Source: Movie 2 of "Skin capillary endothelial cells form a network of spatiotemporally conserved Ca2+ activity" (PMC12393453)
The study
The authors use two-photon microscopy to record calcium in the endothelial cells of the skin capillary plexus of living, anaesthetised adult mice (hairless paw skin), and return to the same regions later.

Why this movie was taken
It is part of the description of unperturbed capillaries, with no drug or gene deletion. Endothelial cells express, after tamoxifen, the calcium sensor GCaMP6s (green, brighter when calcium rises) and H2B-mCherry (magenta, nuclei). Left: Day 0. Right: the same region 24 hours later (Day 1). Each recording is 300 frames, 3.44 s apart (17 min 12 s); a clock is printed, starting at 00:00. The stack covers 12 µm in depth. Scale bar 20 µm. The movie ends with a still maximum intensity projection of GCaMP6s over the recording for each day, in a fire colour scale (Lo to Hi); this part is not time-lapse.

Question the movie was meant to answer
How does the calcium activity of individual endothelial cells in one region compare between two recordings made 24 hours apart?

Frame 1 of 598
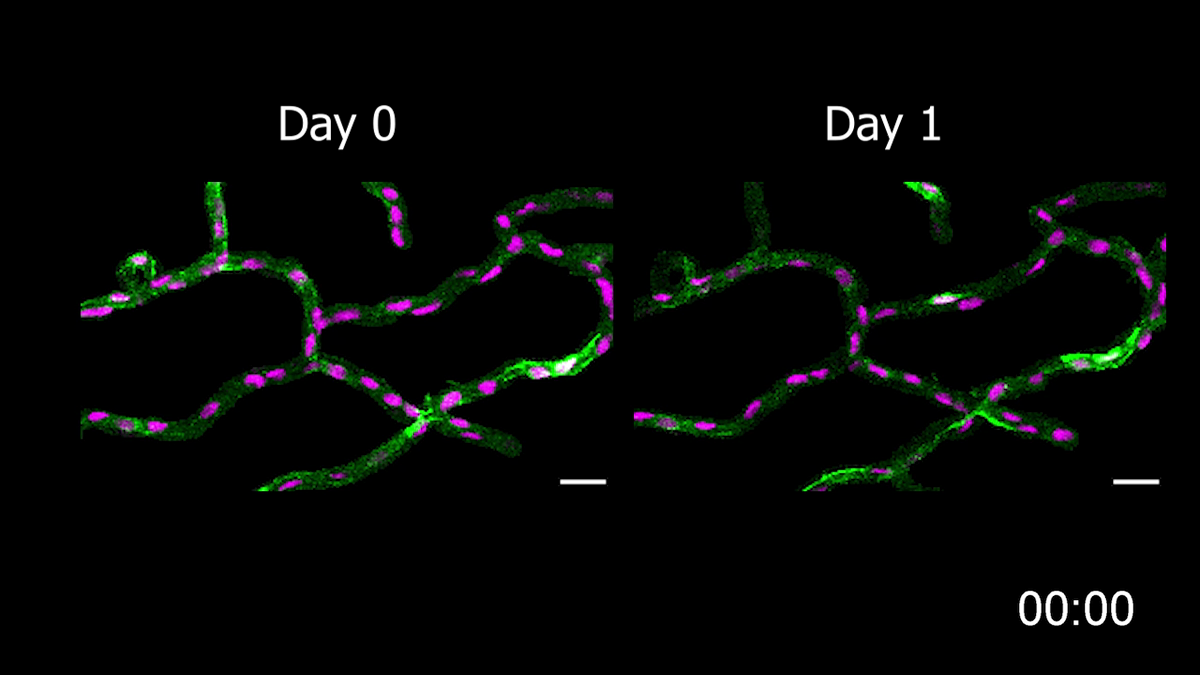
These are skin capillaries, tubes of thin, elongated endothelial cells joined edge to edge around a blood-filled lumen. H2B-mCherry marks their nuclei, strung along each branch, while GCaMP6s reports their calcium. In endothelium generally, calcium rises when IP3 receptors release it from the endoplasmic reticulum or when membrane channels admit it, in response to flow or chemical signals; pumps then clear it. These rises can drive nitric oxide production and adjust junctions and blood flow. The experiment asks whether each cell keeps its own activity pattern for a day or whether active cells change places.

At the start of both recordings, most cells sit at low calcium and a few are high, so the signal is cell-specific rather than shared along the vessel. The curved segment beyond the vessel crossing has strong GCaMP6s signal on both days, and cells at the crossing are also bright. On Day 1, a cell in the upper connecting branch and the isolated upper vessel are high where Day 0 is dim. The branches and most nuclei match, so cells can be compared across days, but nuclei present in the small loop and upper side branch on Day 0 are missing or faint on Day 1, so those walls are probably sampled less. One frame cannot separate a brief transient from sustained calcium or greater sensor expression. The blunt ends are probably vessels leaving the 12 µm stack.

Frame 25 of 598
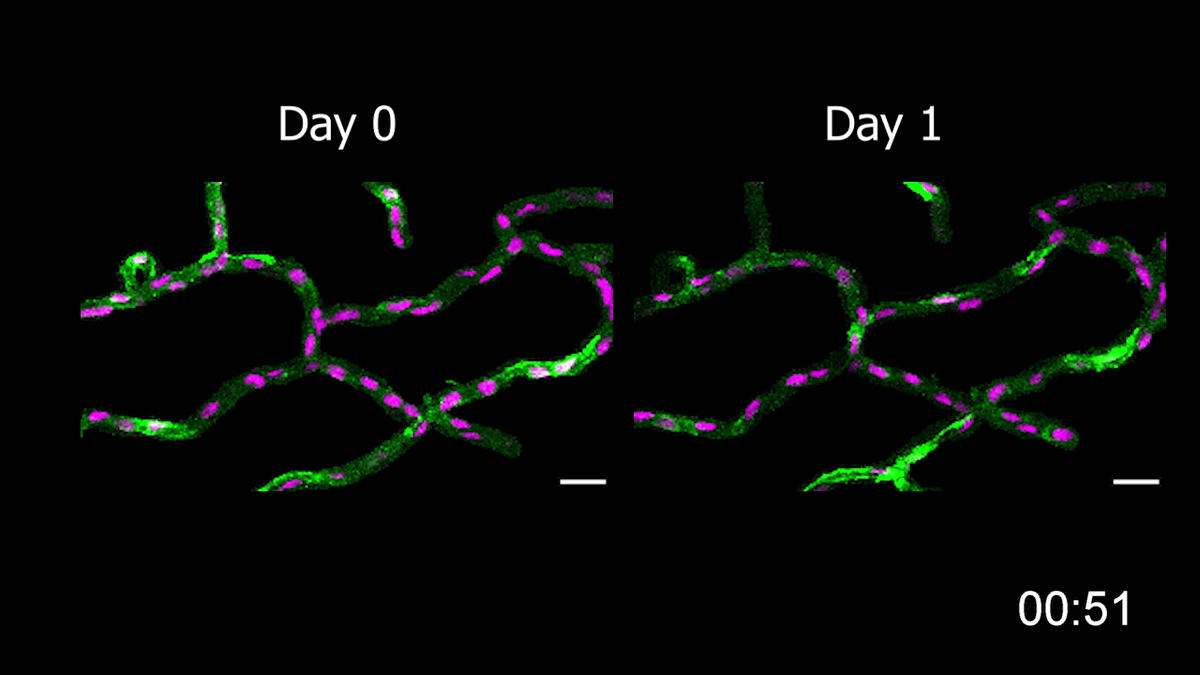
The endothelial cells are firing brief calcium transients, each on its own schedule, while a few stay high. On Day 1, the cell beside the vessel crossing falls, rises again and falls within 51 s, and the connecting-branch cell dims and partly recovers. The cell at the lower end of the bend peaks near 00:20 and the short link next to it near 00:30, possibly a signal handed to a neighbour. The isolated upper vessel stays high on Day 1. On Day 0 its far end climbs too, from about 00:27, while the upper side branch rises and fades, and then the inner cell of the lower left branch, the one nearer the left-hand junctions, fires and lights its own nucleus. These fast reversals show calcium being released or admitted and then cleared, since sensor expression cannot change so quickly; repeated ER release and reuptake is a likely source.

Along the Day 1 branch below the crossing, GCaMP6s signal builds from the lower junction until much of the branch is high. This could be spread within a long cell or recruitment of neighbours; it does not extend through the network. The curved segment stays bright on both days, consistent with sustained calcium, perhaps supported by entry, though high sensor expression could contribute.

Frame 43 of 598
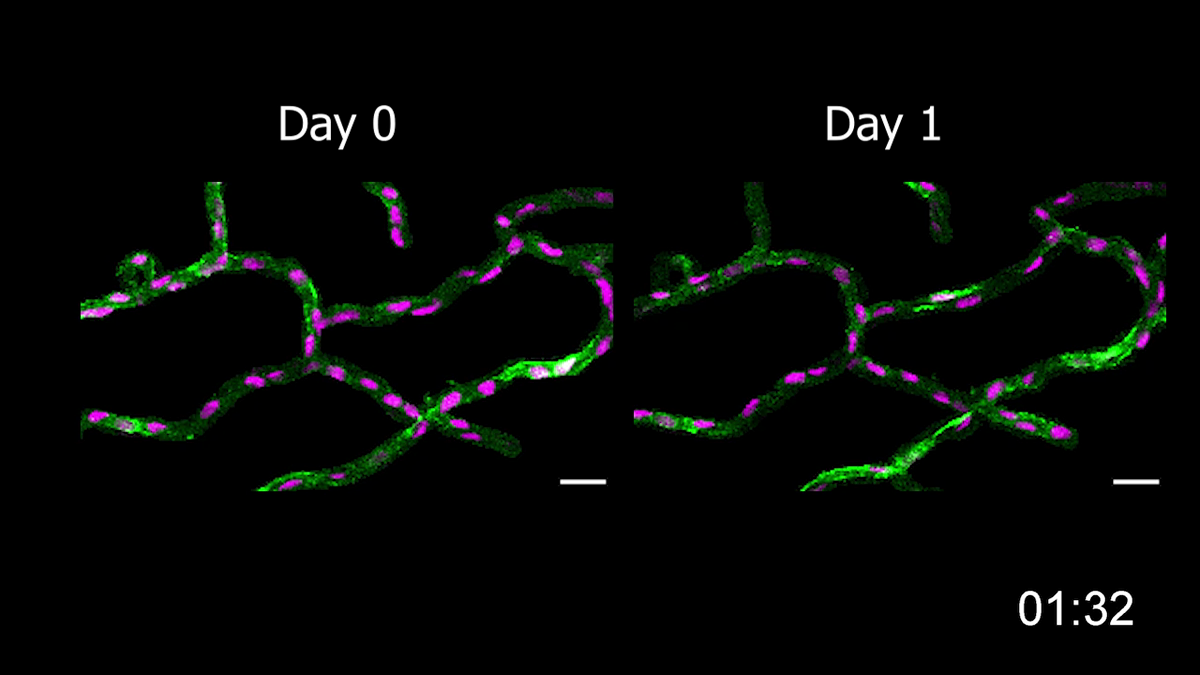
Individual endothelial cells keep firing repeated, mostly unsynchronised calcium transients. On Day 1, GCaMP6s peaks in the connecting-branch cell near the upper junction at about 00:58–01:05, then falls, while another cell farther along the same branch is quiet until it rises at 01:32. The cell linking the two left-hand junctions pulses again around 01:12–01:19. Such recurrence fits cycles of IP3-driven ER release and reuptake, with each cell largely setting its own timing.

Below the crossing on Day 1, the cell beyond the lower junction fades and rises again by 01:26 while the adjoining branch stays high. This favours at least two separately controlled cells over one spread-out signal. Calcium also rises along the blunt branch from 01:19 and is still above rest at 01:32. The isolated upper vessel, high since the start, drops by about 01:29.

On Day 0, the lower-left transient at 01:26 comes from the outer cell, next to the one that fired at 00:51: a different nucleus lights up, so this is a neighbour's turn rather than a repeat. The connecting branch shows brief rises too, so activity there is not confined to Day 1. The curved segment remains high on both days, with some fluctuation on Day 1.

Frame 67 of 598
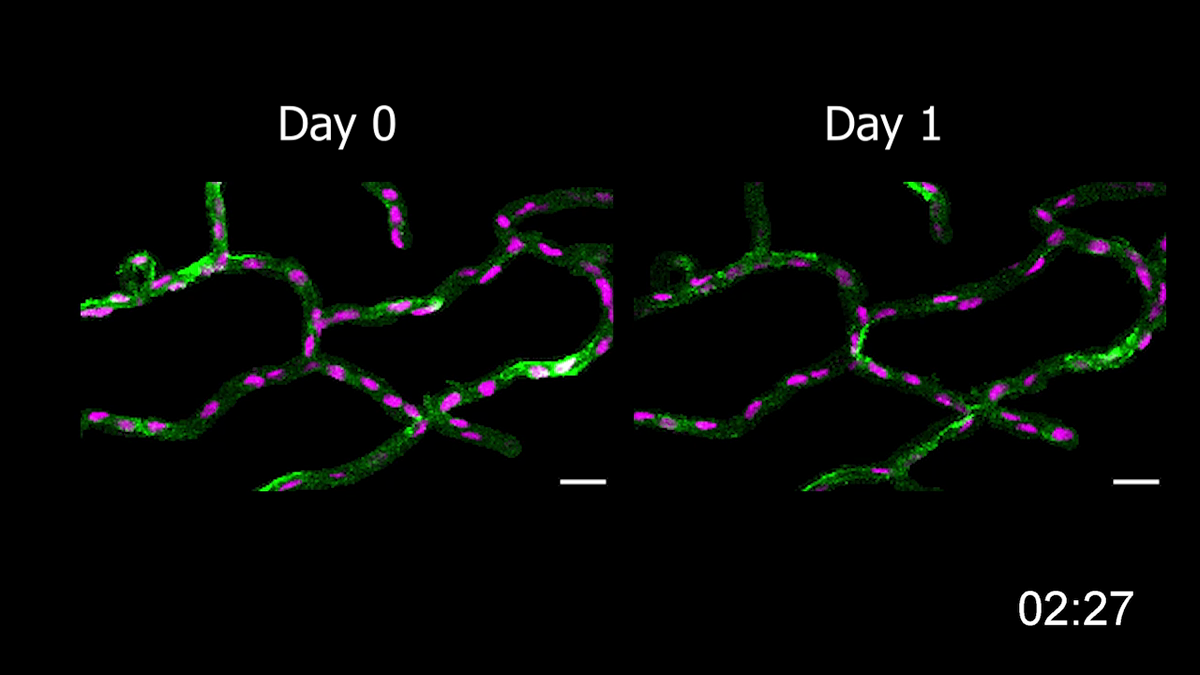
Endothelial cells keep running separate calcium cycles, with some neighbours firing one after another. On Day 0, calcium floods the bend at about 01:39, and the short link between the left-hand junctions roughly doubles its signal some 7 s later; both largely clear by 02:00. In the connecting branch one cell fires at 01:53, is quiet at 02:10 and fires again at 02:21; by 02:34 the next cell along is high instead. Each lights its own nucleus, which favours a neighbour firing next over one wave in a long cell, perhaps through local spread of IP3 or calcium. The inner lower-left cell peaks at 02:17–02:21, about 90 s after its 00:51 event, and is low within seconds, so its calcium is cleared quickly, probably by ER and plasma-membrane pumps. Its outer neighbour rises only weakly this time.

On Day 1, the link pulses around 02:10 and 02:27, while the connecting branch has only weaker, patchy rises. The branch below the crossing declines, so its high state was prolonged but reversible, and the blunt branch is also low by 01:53. The isolated upper vessel floods again from 02:00, only half a minute after its last fall. The curved segment stays high on Day 0 but fluctuates on Day 1.

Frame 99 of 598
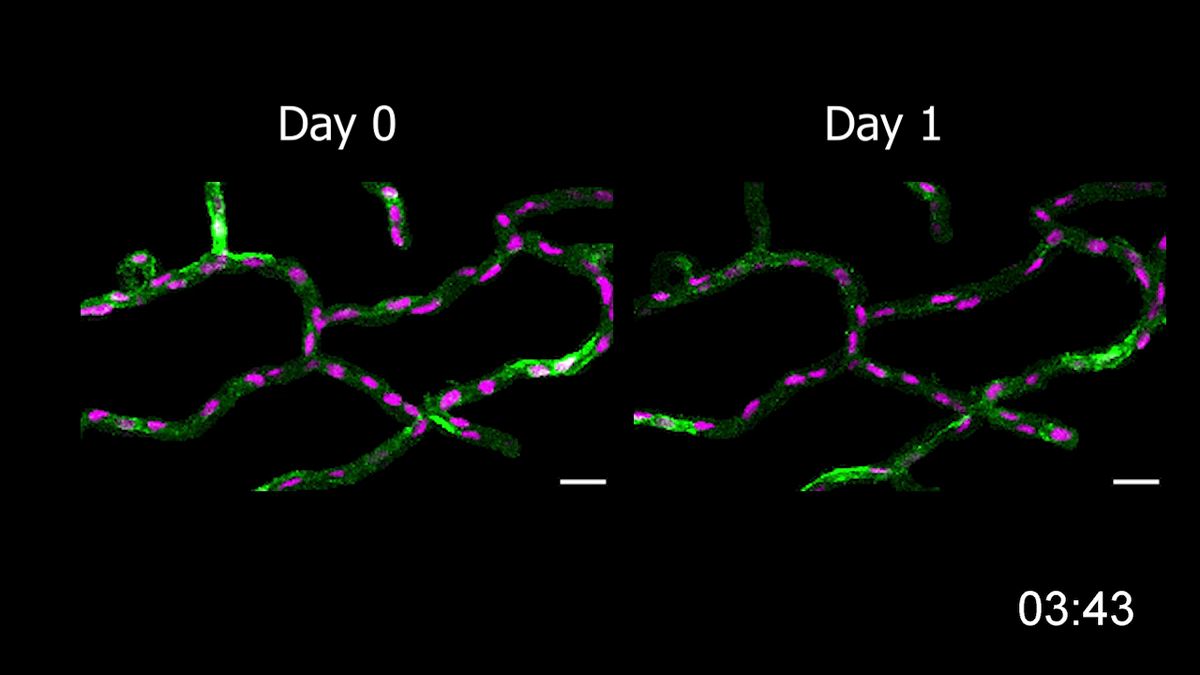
Endothelial cells are now showing brief spikes, plateaus of most of a minute, and a short relay between neighbours. On Day 0, a cell between the lower-left junction and the crossing spikes at 02:45 and is low by 02:55. The small loop's cell rises at the same time but stays high until about 03:29, fading by 03:43. Single ER release followed by rapid pumping could give the spike; the plateau probably needs repeated release or calcium entry. The isolated upper vessel rises at 02:41, and the outer lower-left cell fires at 03:33, about two minutes after its last event. The upper side branch climbs from 03:05 and is still high at 03:43, when the wall past its branch point is also high.

On Day 1, calcium passes from the link (02:38–02:45) to the lower bend (02:48), and the upper bend and the wall toward the upper branch point peak at 02:55. That covers roughly 50 µm in 10–17 s and lights several cells in order, as expected if IP3 or calcium crosses gap junctions, though one instance could be chance. Calcium also rises at the crossing by 03:05, then in the blunt branch by 03:26, falling by 03:43. The outer lower-left cell fires near 03:40, at a site active on both days, whereas the side branch and loop stay quiet. The curved segment remains high on both days.

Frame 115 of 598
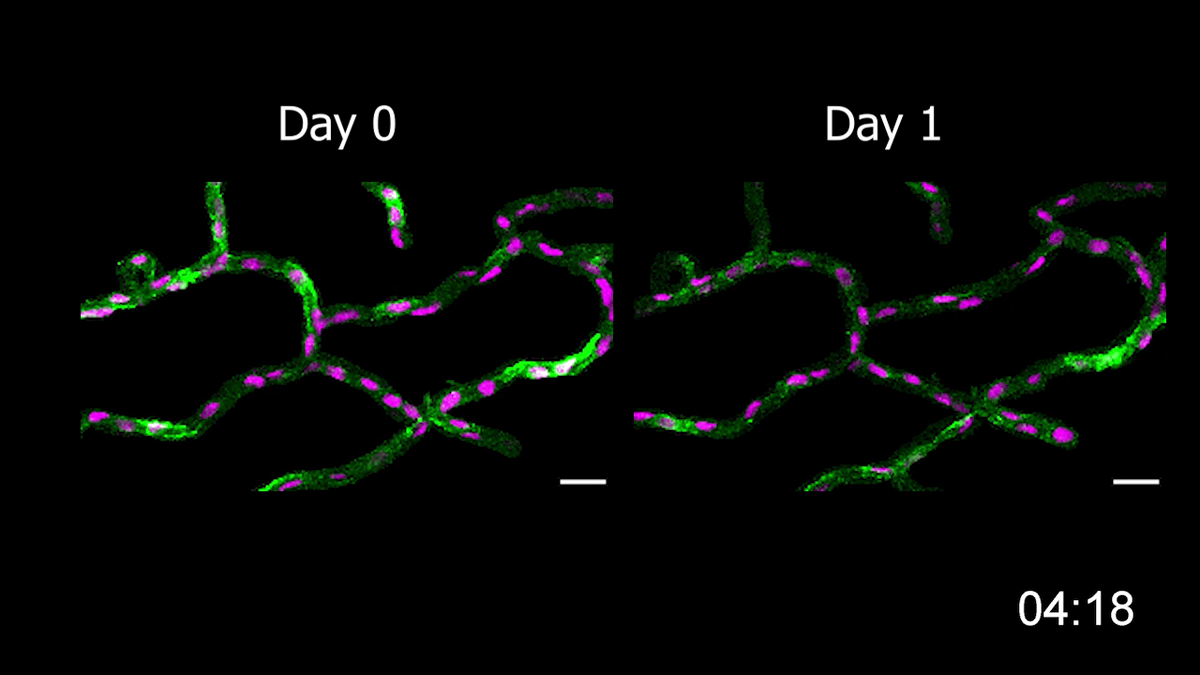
The endothelial cells on Day 0 fire in different places in turn, with little sign of a shared trigger. The upper side-branch plateau ends between 03:53 and 04:07, after about 50 s. The wall past its branch point peaked earlier and only briefly, at 03:36, which favours a neighbouring cell over one long cell. A connecting-branch cell rises at 03:50 and weakens within ten seconds. The far end of the branch below the crossing peaks at 04:07 and is fading by 04:18. By then the bend cell fires again, about two and a half minutes after its last strong event, as does a cell on the other side of the upper branch point. The inner lower-left cell also fires, two minutes after its own last event, starting along one edge at 04:11, probably a wave of ER release spreading through it. The isolated upper vessel's far end is climbing as well.

On Day 1, calcium is high beyond the lower junction at 03:40, then at the junction itself at 03:57, falling by 04:07. At about 04:00 the end of the curved segment nearer the crossing flares, by far its largest rise so far, and subsides within about 15 s. Calcium there is therefore not simply sustained: transients ride on a raised level. The bend and side branch stay quiet.

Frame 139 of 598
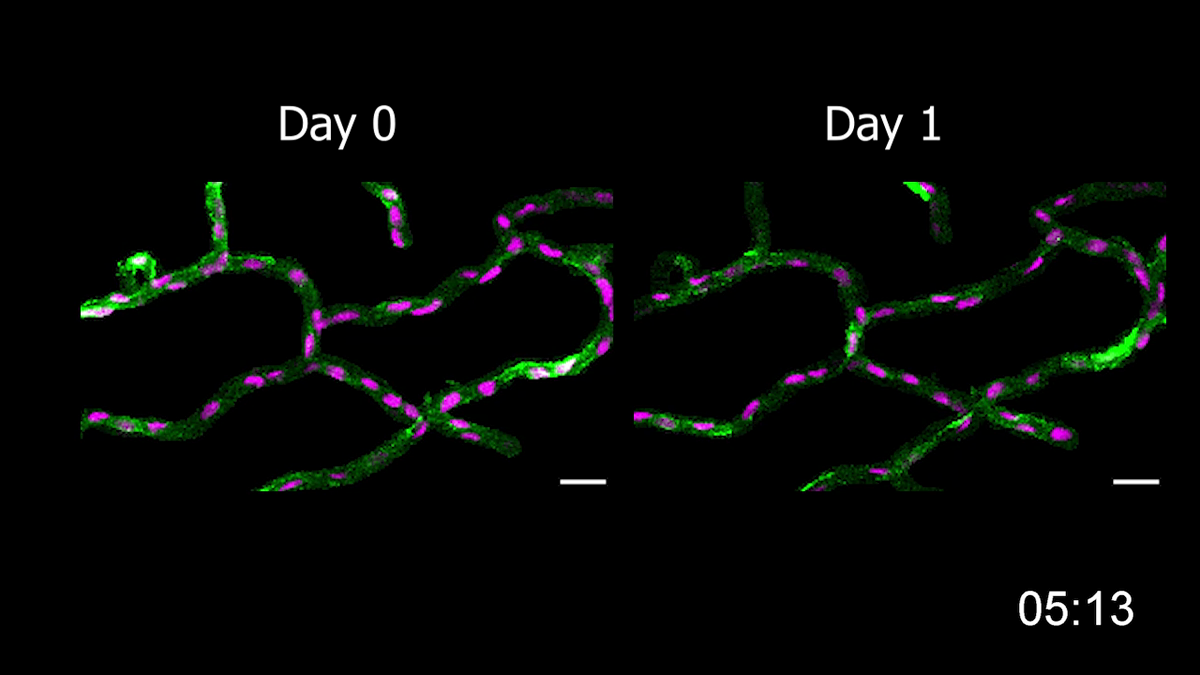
Individual endothelial cells on Day 0 are repeating not only their firing but also the shape of their earlier events. The bend cell peaks at 04:28 and is largely clear by 04:45, somewhat longer than its previous transient but still brief. The small-loop cell rises by 04:38 and is still above rest at 05:13, a second plateau beginning about two minutes after its first. Event duration may therefore be partly cell-specific, probably set by the balance of ER release, calcium entry and pumping, though two events per cell is thin evidence. The far end of the isolated upper vessel holds its own plateau, peaking near 04:38 and clearing partly by about 05:00, while its blunt end stays low. A connecting-branch cell spikes at 04:52 and is low by 05:06, when the cell at the far left of the upper branch rises.

On Day 1, the bend and a connecting-branch cell both rise at about 04:31, the loop stays quiet, the isolated upper vessel climbs to a high level from 04:48 to 05:06, and the link fires at 05:13. In the curved segment, calcium falls nearer the crossing while staying high farther along the curve, so the “sustained” signal there probably comes from more than one cell, or from uneven calcium within a long one.

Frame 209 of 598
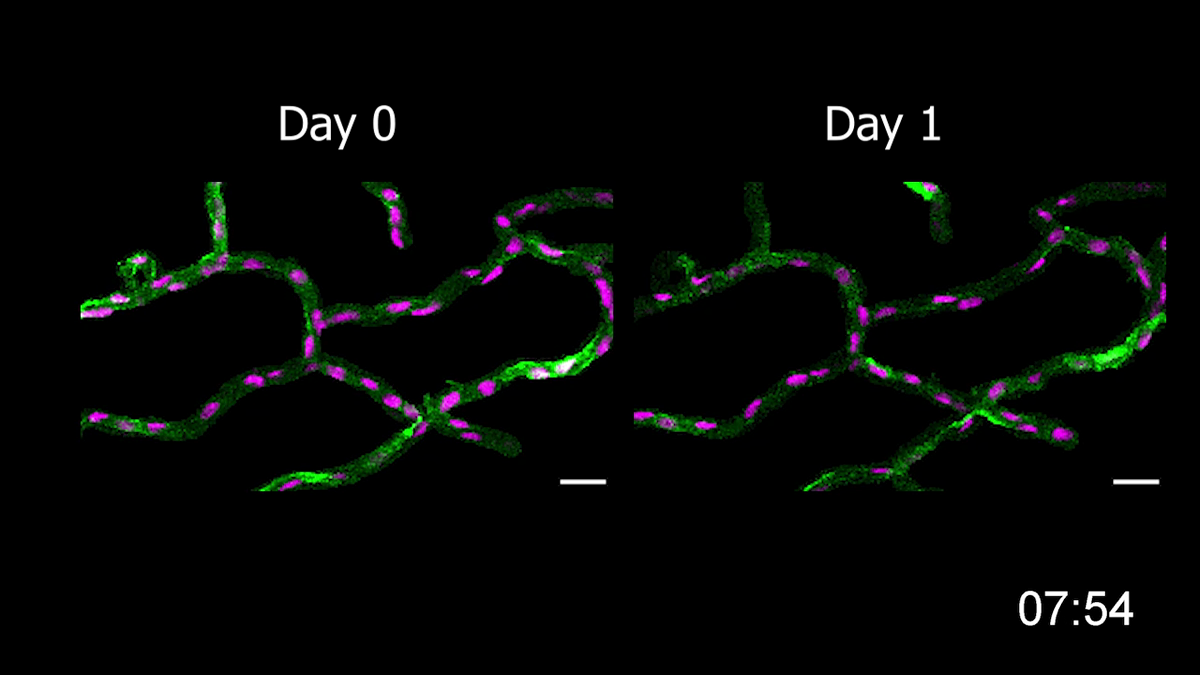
The endothelial cells keep cycling calcium, irregularly at most sites but not at all of them. On Day 0, the small-loop cell clears its plateau by 05:40, is strongly high again at 06:14 and falls by 06:35, so its plateaus are not evenly spaced. The bend and the outer lower-left cell are both high at 05:40 and low by 06:08; with quiet cells between them this is probably coincidence. A cell between the loop and the branch point spikes at 05:57, the bend fires again at 06:42, and activity appears in the connecting branch (06:35), beside the upper branch point (07:00) and at the far end of the branch below the crossing (07:27–07:54). The isolated upper vessel gives smaller, frequent rises.

On Day 1, two neighbouring lower-left cells fire in sequence: the inner one at 06:35, then the outer one at 06:52, quiet by 07:54. The link, which has pulsed often on Day 1, fires again around 07:00 after the bend at 06:21–06:42, and the crossing rises by 07:30. The isolated upper vessel stays high to about 06:25, then floods again at 07:37. Its last three rises began about 2 min 49 s apart, a slow and fairly regular cycle, as expected if IP3-driven release alternates with refilling of ER stores. The curved segment stays high on both days.

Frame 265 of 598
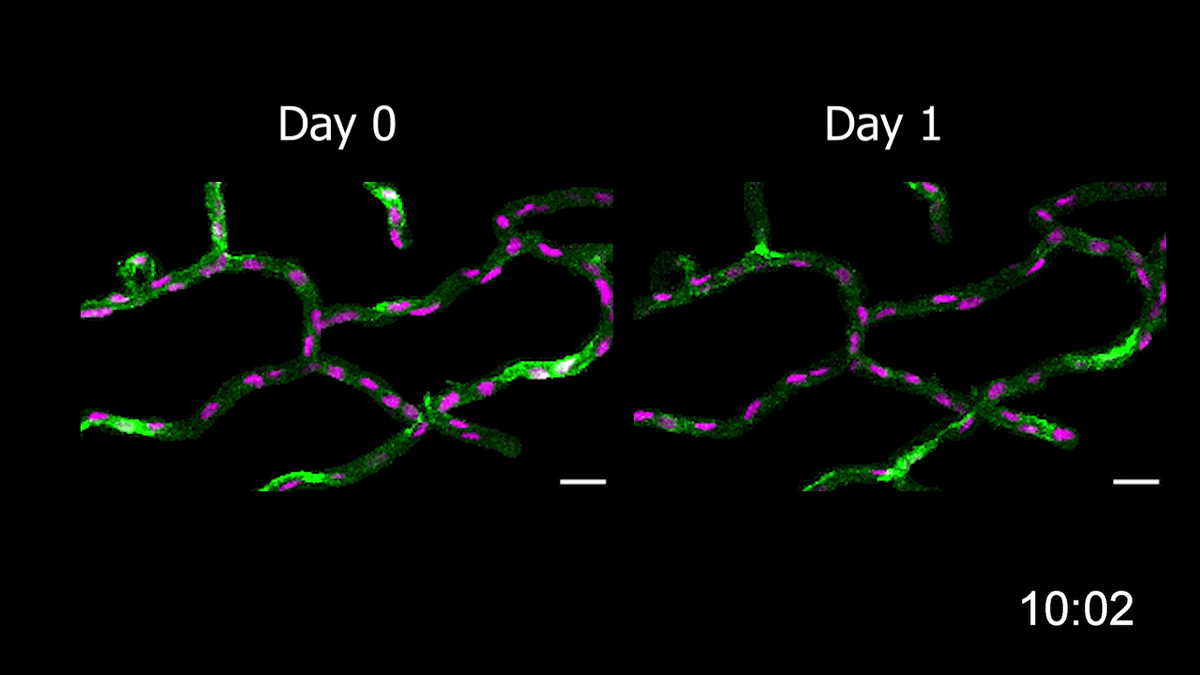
Calcium now sweeps through several neighbouring cells of the isolated upper vessel on Day 0. Its far end has flickered and held plateaus since the first minute, but at 09:13 calcium rises around the middle and blunt-end nuclei, and by 09:17–09:20 all three visible nuclei are lit, the strongest rise at the blunt end so far. The stretch beyond the far nucleus peaks at 09:31. The blunt end then clears while the far end stays high to 10:02. Such an orderly spread over a few cells in under 20 s suggests IP3 or calcium crossing gap junctions, with each cell then pumping it out at its own rate; waves between neighbours are known in arterial endothelium (PMC4836367).

Also on Day 0, the side branch and the wall past its branch point rise together near 08:15 and fall by 08:39, but at 09:48 the wall is high with the side branch low, which favours neighbours that sometimes fire together. The bend fires at 08:01 and 09:10, the inner lower-left cell at 08:32 and the outer one at 09:58.

On Day 1, the isolated vessel's plateau ends by about 08:49. The bend rises at 09:10 and the wall toward the upper branch point from about 09:20, the same order as at 02:48–02:55. By 10:02 the upper branch point, blunt branch and lower junction are high. The curved segment stays high on both days.

